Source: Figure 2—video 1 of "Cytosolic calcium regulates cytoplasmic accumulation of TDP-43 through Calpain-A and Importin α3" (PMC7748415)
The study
The authors use Drosophila sensory neurons (class IV dendritic arborization, C4da) to ask what controls how the protein TDP-43 (TBPH in flies) is distributed between nucleus and cytoplasm. One tool is optogenetics: blue light opens channelrhodopsin, intended to raise calcium in these neurons for a short time.

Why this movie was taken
It is a behavioural check of the optogenetic set-up. It films a whole larva whose C4da neurons express channelrhodopsin (20XUAS-ChR2.T159C-HA/+; UAS-ChR2.S/ppk1a-Gal4). By the methods, larvae are raised in the dark on food with 1 mM all-trans-retinal, which channelrhodopsin needs, and used at 5 days after egg laying; the light is 470 nm. The genotype lists no fluorescent reporter, and the paper does not explain the yellow-green colour, so do not read brightness as calcium. Single view; the first frame is mostly dark. Frame interval, playback speed, light-on time and scale are not given.

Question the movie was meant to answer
Does the larva's behaviour change when blue light stimulates its C4da neurons, and if so, how?

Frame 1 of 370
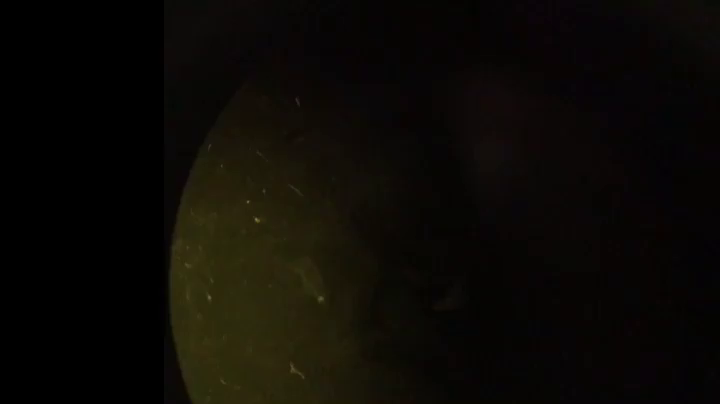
The system is a whole Drosophila larva in which blue light can stand in for a painful stimulus. Its C4da neurons spread branched dendrites beneath the epidermis across the body wall and send axons to the ventral nerve cord. From other work, these cells are nociceptors: noxious heat, harsh touch or a parasitoid wasp's sting makes them fire, and central circuits turn that into C-shaped bending, corkscrew rolling and then fast crawling. An undisturbed larva instead crawls by waves of segmental muscle contraction.

Here ppk-Gal4 drives channelrhodopsin in C4da neurons, and dietary retinal makes the channel light-sensitive. Blue light should let cations in and depolarise the cells, with calcium entering through the channel and probably through voltage-gated calcium channels. Behaviour reports only that the neurons drove the circuit; it does not measure calcium. C4da neurons also sense strong blue light natively, and larvae avoid it, so turning or faster crawling alone would be weaker evidence than rolling.

The animal's state cannot yet be read. Only part of the field is lit, probably the substrate with bright specks, and I cannot identify a larval body with confidence even after brightening. This single frame therefore gives no behavioural baseline and does not show whether stimulation has begun.

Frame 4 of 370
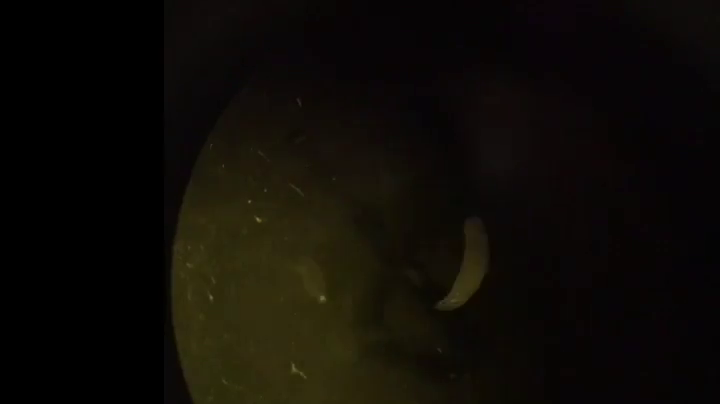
The larva is now in view, and its body is held in a shallow bend, but it has not visibly rolled or crawled. Light has spread over an animal that was already there: its tapered end, probably the head, stays nearly in place while the rest of the trunk becomes visible. The faint patch beside the lit substrate in the first frame was therefore probably this end of the larva, which I had not identified.

The curve means the body-wall muscles are shortened more on the inner side than on the outer. That could be an ordinary turning or resting posture, or an early nociceptive bend. With no view of the whole body beforehand, the two cannot be separated.

If the spreading light includes the 470 nm stimulus, channelrhodopsin should open within milliseconds, and C4da firing would then have to recruit the central escape circuit. The brighter body reflects illumination, not neuronal activity. Tightening of the bend or rotation about the long axis would be the informative next step.

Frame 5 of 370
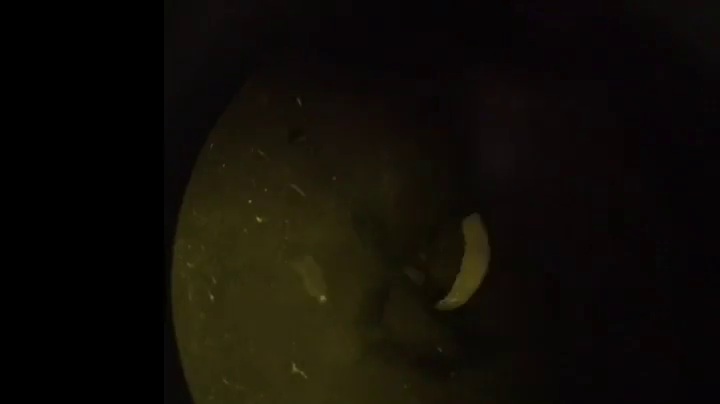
The larva holds its shallow C-bend. The tapered end, probably the head, stays in place, and the body neither rotates about its long axis nor crawls. The opposite end now looks slightly longer and angled a little toward the inner side of the curve. It was the dimmest part of the animal before, so better lighting could explain this, and I would not call it a tightening bend.

The concave edge now looks finely scalloped, probably cuticle folding between segments where the muscles on that side are shorter. That fits sustained unequal tone across the body wall, but a resting or turning larva would look the same.

Adjacent frames may be too close in time to show a response. Channelrhodopsin opens faster than behaviour follows: in other larval work, rolling comes only after C4da firing has recruited central neurons and then motor neurons. Lack of movement here therefore does not show that the neurons are silent.

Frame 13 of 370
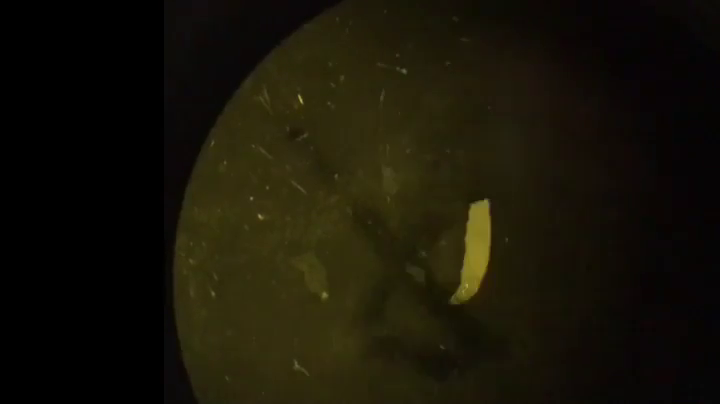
The larva is now moving: its C-bend relaxes and the whole body shifts a small fraction of its length along its own axis. The blunt end advances steadily over the fixed substrate, and the tapered end stays put at first, then is drawn in after it. The inner-side muscles have probably relaxed relative to the outer side while segmental contractions, which I cannot resolve, carry the trunk along.

The blunt end leads, so my assignment of the tapered end as the head is now doubtful. Either the blunt end is a retracted head and this is forward movement, or the larva is backing up, which larvae also do when avoiding noxious input.

Straightening weakens the idea that the earlier posture was the start of a nociceptive bend. I see no clear rotation about the long axis. The movement could be ordinary crawling or a mild response to light, and with light-on time unknown it cannot be credited to channelrhodopsin.

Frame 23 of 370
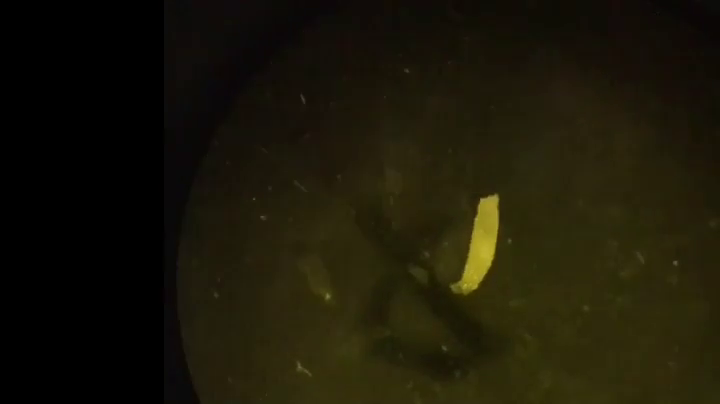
The larva advances a little further with its blunt end leading, then nearly stops, which looks more like slow, intermittent locomotion than escape. Measured against fixed marks on the substrate, both ends shift by only a small fraction of body length. Most of this comes early, and there is little net travel by the end. Body length hardly changes, so I cannot resolve a peristaltic wave.

The trunk stays gently curved, while the tapered end now hooks more sharply toward the inner side. This probably reflects stronger one-sided muscle contraction in the terminal segments. If that end is the head, it could be a small head turn during a pause in backing up; if it is the tail, it may simply be trailing. Polarity remains unsettled.

The lit area keeps shifting across the substrate, so the illumination is still changing, but nothing identifies 470 nm onset. Without whole-body C-bending or rolling, there is still no behavioural sign that C4da neurons have recruited the nociceptive escape circuit.

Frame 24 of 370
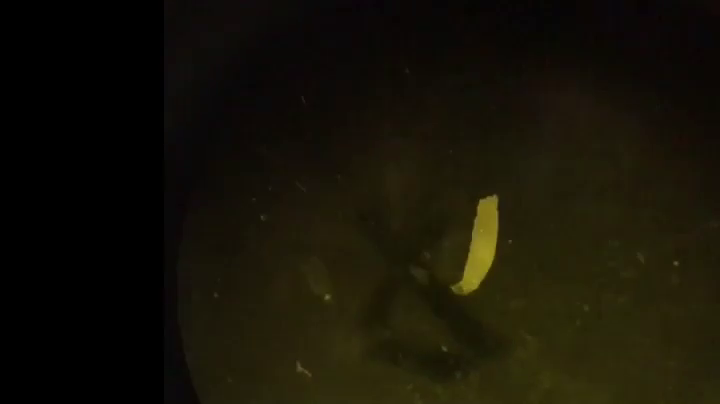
The larva holds still over this single-frame step: both ends keep their places against the fixed specks, the trunk keeps its gentle curve and the tapered end stays hooked inward. The body-wall muscles are therefore probably holding steady, uneven tone, with no new wave of contraction large enough to see. This continues the near-stop noted before and does not settle which end is the head.

What changes is the illumination, which fades over the blunt end and the substrate beyond it. Dimming of that part of the body is therefore no sign of altered C4da activity. If this light includes 470 nm, the channelrhodopsin drive could now differ along the body, but that is a guess. One frame is probably too short for the escape circuit to show a response, so the absence of bending or rolling here says little about whether the neurons are firing.

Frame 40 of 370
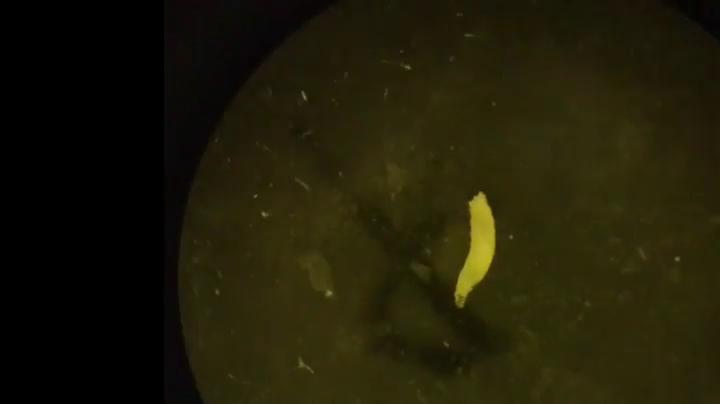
The larva is repositioning its ends rather than travelling. The tapered end stays hooked at first, then swings out of the hook and extends away from the trunk in one quick step. It stays extended, shifting only slightly sideways. Meanwhile the blunt end moves gradually toward the inner side of the curve and narrows, with almost no advance along the body axis. One-sided contraction in the terminal segments has probably relaxed, while circumferential muscle squeezes the fluid-filled body and lengthens that end.

Unhooking, reaching and small dark marks at the tip, possibly mouthparts, make the tapered end more likely to be the head. If so, the larva is casting its head to explore, and the earlier blunt-end-first movement was backing up. The marks could also be shadowed cuticle folds.

Lighting becomes broader as this happens, but head casting is also normal during pauses. I see no full C-bend or roll, so recruitment of the C4da escape circuit is still not shown.

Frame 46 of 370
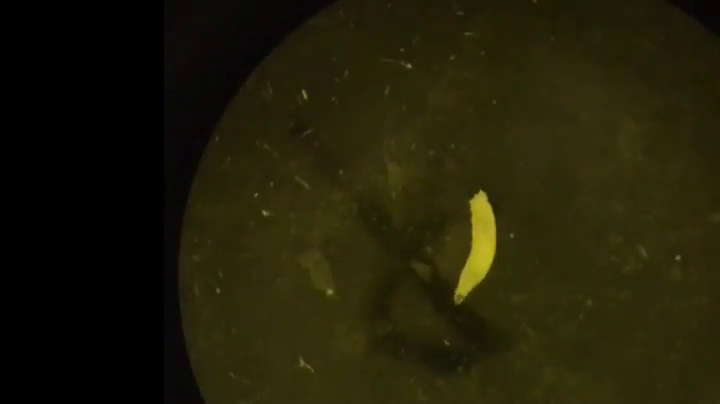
The larva is pausing. It keeps its shallow curve and its place on the substrate, so the body-wall muscles are probably holding steady, slightly uneven tone without launching a locomotor wave. The only change I would credit is at the tapered end, which draws in by a very small amount and keeps its dark tip marks. If this is the head, as now seems more likely, longitudinal muscles in the front segments are probably pulling it partly back after the reach.

The blunt end now shows a small projection at its tip. This could be the posterior spiracles, the paired openings of the air tubes, which would also make that end the tail, but I cannot resolve it well enough to be sure.

The illumination is now fairly even over the whole animal, so poor lighting is unlikely to hide a large movement. The larva does not C-bend, roll or crawl fast. Without knowing when the 470 nm light comes on, this quiet posture could be baseline or a lack of response.

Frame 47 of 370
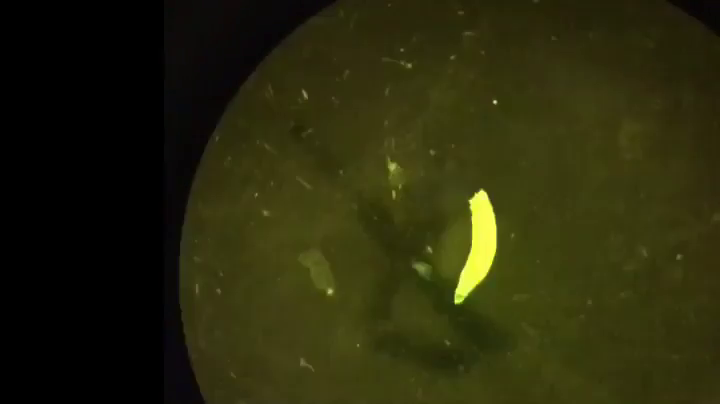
The 470 nm stimulus has probably just switched on, and the larva has not yet responded. In one frame the whole animal brightens sharply, far more than the substrate. Some debris lights up while other specks fade, so this looks like a new light source or angle rather than only a camera gain change. The body's glow could be autofluorescence of cuticle, gut or food under blue light. It is too sudden and uniform to suggest C4da calcium, and the genotype lists no reporter.

The larva keeps its shallow curve, and both ends stay in place, so this pause is the posture from which any response will start. If blue light has arrived, channelrhodopsin should already be passing cations and depolarising C4da neurons. Central circuits and muscles would still need time to act, so stillness here is expected. Bending or rolling in the next frames would link behaviour to this step, although native light sensing would need a control.

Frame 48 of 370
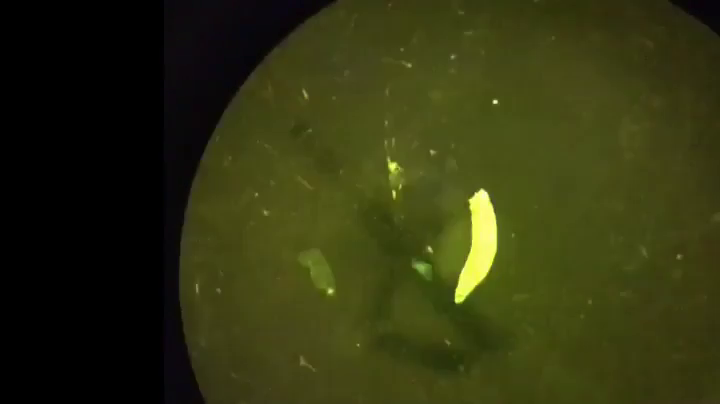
The larva has not yet responded: it keeps its shallow curve, and both ends stay in place, so the body-wall muscles are still holding the pre-stimulus posture. The light is still rising. Substrate and debris now brighten along with the animal, which fits a lamp reaching full output or the camera adjusting to it, and argues against a signal from C4da neurons. The body is close to saturation, so the dark marks at the tapered end, probably the head, are largely washed out, and small mouthpart movements or muscle contractions could be missed.

If this is the 470 nm light, channelrhodopsin is probably already depolarising the C4da neurons. The delay would then lie downstream, where their firing must recruit central escape neurons and motor neurons before the body bends. One more still frame, of unknown duration, neither supports nor weakens that idea. The outline remains sharp enough that a C-bend or travel would show; rolling will be harder to see in so uniform a body.

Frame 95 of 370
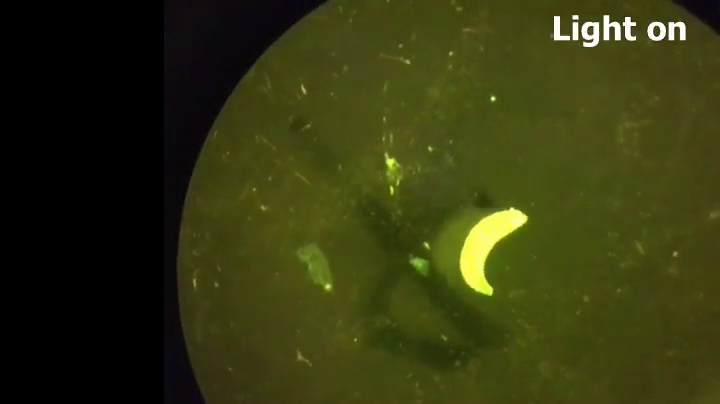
The larva answers the light with strong whole-body bending, the first behaviour here that fits nociceptive escape, and it starts almost at once. The probable head draws in within two frames of the sudden brightening, and within seven frames the body is about one sixth shorter. The "Light on" label comes up at frame 51, four frames after the brightening, which supports that step as stimulus onset. The trunk tightens into a C, deepest near frame 63, straightens by about 82, and by 92 is curled the opposite way, with little net travel.

Channelrhodopsin is probably depolarising the C4da neurons, whose firing recruits central escape circuits and motor neurons. Longitudinal muscles would contract harder on one flank, and afterwards on the other. In other work, rolling means turning about the long axis while the C is kept and the larva moves sideways (PMC11357356). Reversal almost on the spot is therefore bending, not a shown roll.

The dark marks at the tapered tip reappear during the first bend, modestly supporting it as the head. The timing links the response to light, but native light sensing remains possible without a control lacking retinal or channelrhodopsin.

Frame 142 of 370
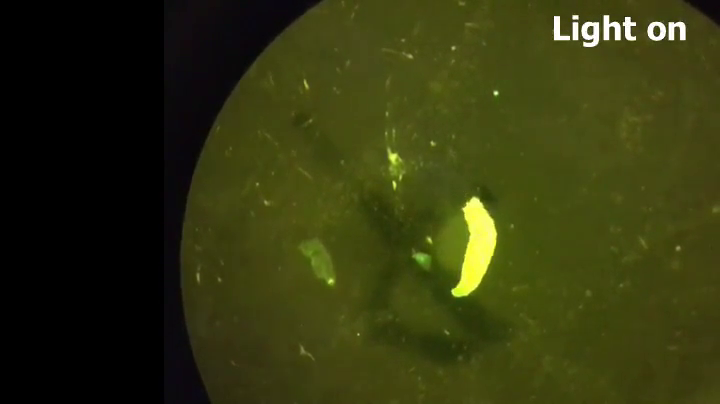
The larva keeps responding while the light stays on, reversing its body bend a second time. The deep C opens, the trunk becomes almost straight and compact, and then it curves toward the opposite flank. Both ends finally hook inward, though the new bend is shallower than the last. Longitudinal muscles on the two flanks have probably exchanged dominance again, consistent with continuing C4da drive to escape circuits.

The body shifts sideways by about one body width, toward the convex side of the first C. After the bend reverses it moves back by nearly as much, toward the new convex side, so net travel is small. In other work, muscle contraction travels around the circumference during rolling and peaks on the inner side of the C (PMC13615696), so a sustained roll should keep its bend and its direction. This out-and-back movement therefore fits side-to-side bending better, though short partial rolls in each direction cannot be excluded in this saturated body.

Repetition makes a single startle less likely, but not native light avoidance. The shallower bend is too little evidence for adaptation.

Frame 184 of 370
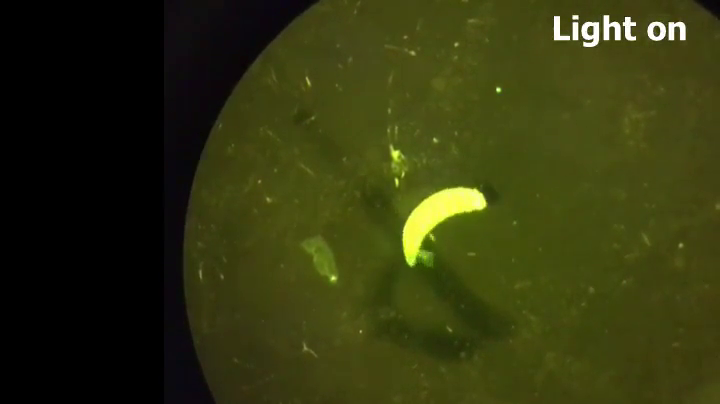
The larva reverses its bend a third time, then moves sideways with the C on one flank, the strongest hint of escape rolling so far. It first straightens as its narrower end unhooks, then shortens and curls toward the opposite flank, where longitudinal muscles are now probably contracting harder. The rear half briefly straightens while the front stays hooked, and the C re-forms on the same flank. From the first curl it shifts by about one and a half body widths toward its convex side. A debris fragment that lay outside the curve ends up inside it, so the trunk has passed across it.

A small point at the blunt end, probably the posterior spiracles, lies on the convex margin before the deep curl and on the concave margin during it. The tail at least has therefore probably turned about the long axis.

In other work, C4da firing drives rolling through central escape neurons, and rolling larvae keep the C and move at right angles to the body (PMC11357356). A partial roll therefore fits this stretch better than thrashing in place. Surface marks on the trunk are washed out, so rotation of the whole body is unresolved, and a no-retinal control is still needed.

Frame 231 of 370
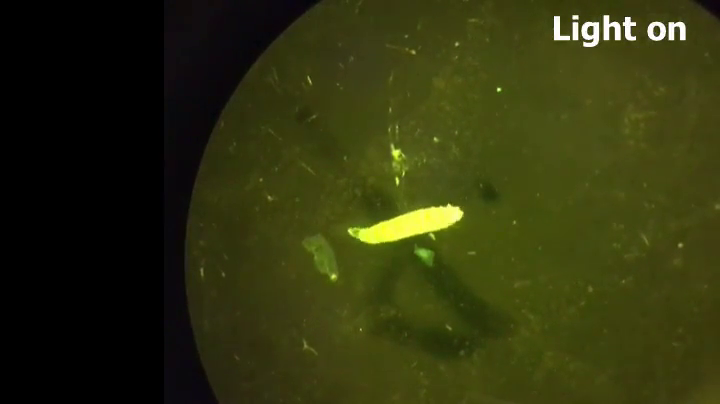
The larva moves out of deep C-bending into a straighter, longer posture while the light stays on. It first tightens the existing C, then abruptly opens into a short, straight body about one body width further toward the former convex side. As it lengthens, it curves only moderately the other way, the blunt end hooks sharply, and the trunk then straightens. Longitudinal muscles on the two flanks probably exchange dominance again before their tone evens out.

At the end, both ends shift a little toward the tapered tip, where dark marks and a translucent cap reappear. This strengthens its reading as the head and suggests the start of forward crawling, though one small advance is not an established gait. In other work, C4da-driven bending or rolling gives way to fast crawling, so this may be a switch within the escape sequence. Weaker channelrhodopsin drive or circuit adaptation could also explain it.

The point at the tail, probably the spiracles, lies on one margin as the C opens and on the other once the body is straight. The tail has probably turned again, although the sideways C did not continue into a clear roll.

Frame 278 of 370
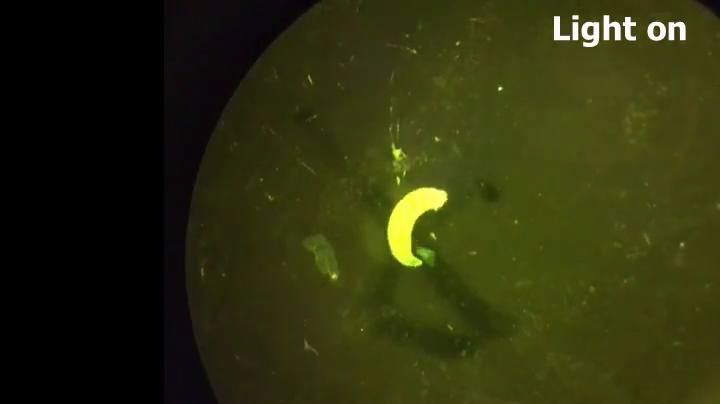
The larva returns to strong C-bending under continued light, so my suggestion that it was switching to forward crawling now looks wrong. From its straight posture it curls toward one flank, with the dark-tipped tapered end hooked inward, then reverses into a C facing the other flank. It holds that C, slowly opens it to a straight, compact body, and quickly bends again toward the same flank.

In the reversal both ends sweep across while the mid-trunk barely moves sideways, which suggests longitudinal muscles exchanging dominance rather than a roll carrying the larva along. The point at the tail nevertheless lies on opposite margins before and after it, so the rear has probably turned as well. The repeat to the same side would suit either renewed one-sided contraction or part of a rotation. The trunk also swings to a new heading with little net travel. The tip marks disappear, probably through head retraction, rotation or glare.

Renewed deep bending argues against lasting adaptation and suggests that C4da drive still recruits escape circuits, probably in bouts.

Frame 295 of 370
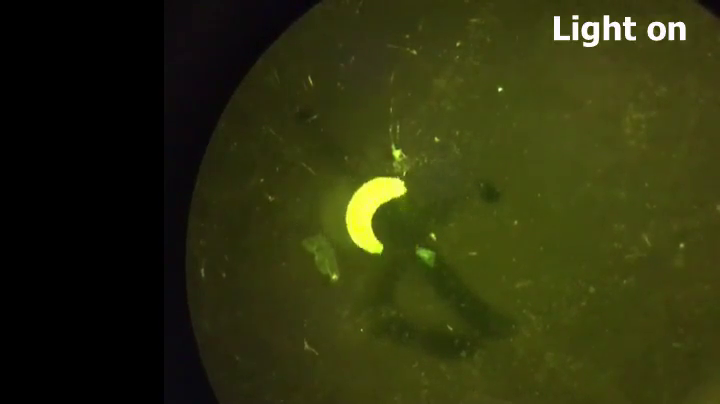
The larva now carries a C-bend sideways without reversing it, which fits escape rolling better than thrashing. It first tightens the C, then opens it as the tapered end unhooks and extends, and finally curls again toward the same flank. Throughout, the trunk moves toward its convex side, by about one and a half body widths, leaving behind the debris that lay beside its tapered tip.

In other work, rolling combines a maintained bend with muscle contraction that progresses around the circumference (PMC13615696), and carries the larva at right angles to its body (PMC11357356). The travel here is almost purely at right angles; if the larva rolled without slipping, this distance would be roughly half a turn. Rotation cannot be followed in this stretch because glare hides surface landmarks, so a sideways swing or slide is possible. A dark mark appears at the tapered tip as it extends, probably mouthparts exposed by head extension, though rotation could also reveal it.

Lateral escape so late under light suggests that C4da drive remains effective, and again argues against lasting adaptation.

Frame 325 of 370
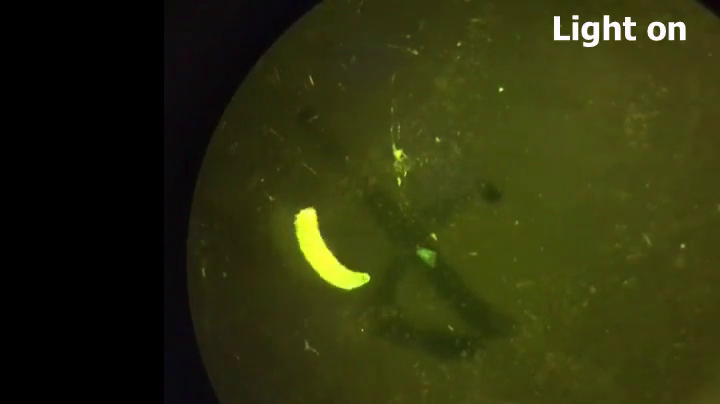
The larva stays in lateral escape, cycling its bend without reversing it, and here shows the clearest sign so far that its tail rolls. The C hooks tightly at the tapered end, abruptly opens, re-forms on the same flank, straightens again and ends as a longer, shallower curve. The body travels more than two body widths toward its convex side, covering debris that had lain ahead of it. Longitudinal muscles are probably contracting in repeated bouts, as continued C4da drive recruits escape circuits.

The pointed projection at the blunt end, probably the posterior spiracles, stands on the concave margin as the C first opens and on the convex margin near the end. The bend keeps its side throughout, so a change of bend cannot explain this; the tail has probably turned by about half a circle. That is what rolling within a maintained C would produce.

The blunt end sweeps much farther than the tapered end, which barely moves after the first opening, so some of the displacement is a swing about the head. A full turn of the trunk is not shown. The shallower final curve could be another opening phase, and does not yet show that the response is weakening.

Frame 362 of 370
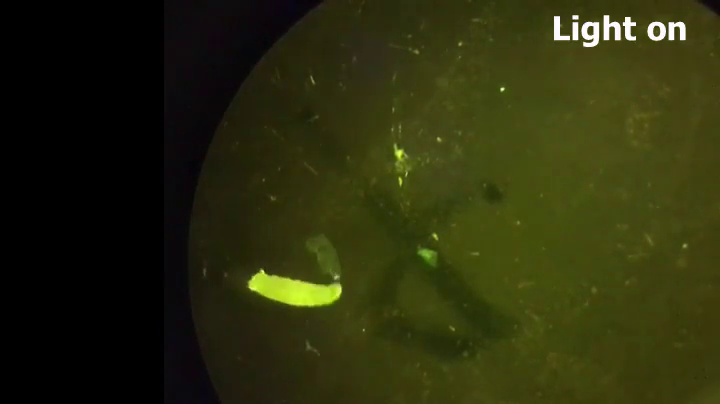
The larva is still in repeated escape bending under sustained light, and its trunk mainly pivots about the tapered end, the probable head. It tightens into a C, abruptly straightens as the blunt end sweeps about half a body length within a few frames while the head stays nearly in place, re-forms a deep C on the same flank and opens again. Muscles on the inner side of the bend are probably still contracting in bouts, so C4da drive seems not to have faded.

The body gains a little under two body widths toward its convex side, about half of it during the swing. The rest comes while the C re-forms. The projections at the blunt end, probably posterior spiracles, are back on the concave margin during both Cs. With their earlier place on the convex margin, this supports further turning of the tail, so thrashing, pivoting and partial rolling are probably mixed here.

The swing uncovers the pale debris fragment that the trunk had been lying on. Head and trunk have thus travelled across it and left it in place. Channelrhodopsin's role still needs a no-retinal control.

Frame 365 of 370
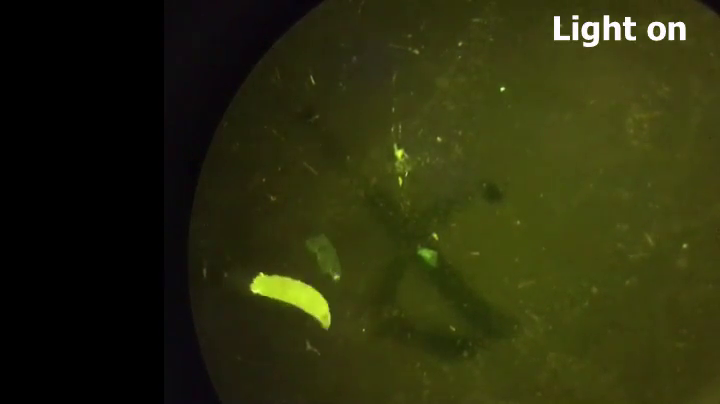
The larva reverses its bend while the light stays on, this time by swinging its head end around an almost stationary tail. The tapered end unhooks, the trunk becomes straight and slightly shorter, and the front then sweeps across, lengthens and hooks toward the opposite flank. Longitudinal muscles on the first flank have probably relaxed as those on the other contract, mainly in the anterior and middle segments. That would fit C4da drive still recruiting escape circuits in bouts.

The paired projections at the blunt end, probably posterior spiracles, keep their place and orientation throughout. The rear is therefore not rotating during this reversal, which is better read as thrashing than as part of a roll. A dark mark reappears as the tapered tip extends, again fitting mouthparts and a head. The head now moves most, so the previous pivot around it was only a phase.

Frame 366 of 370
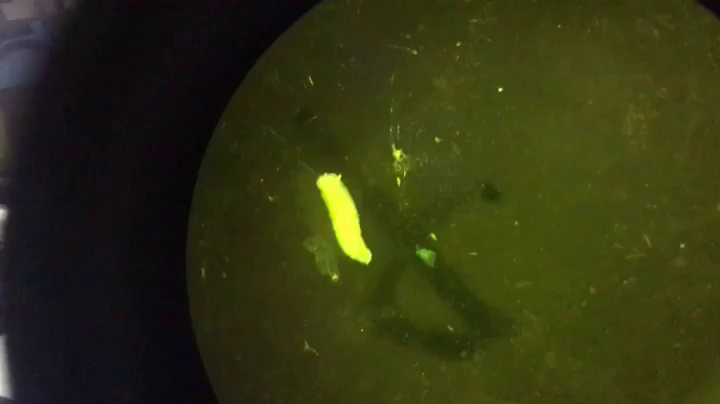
The larva's later behaviour is not shown here, because the film has jumped back to an earlier moment. Its outline, heading and place among the debris coincide with frame 304, when it was opening a C during lateral escape; no other stretch matches. The label and the dark side border are missing, so this is probably a leftover piece of the same recording without the added graphics.

The gently curved posture about one body length from the previous frame is therefore not a crawl, a roll or a recovery. It says nothing about whether escape drive is fading, and the strong glow does not show whether the light stayed on after frame 365. What can be read is only what the earlier frame showed: a nearly straight trunk between two bends to the same flank, with the probable spiracles standing on the side that forms the inside of those bends.

The response to light should be judged from the labelled stretch, which ended with a fresh reversal of the bend.

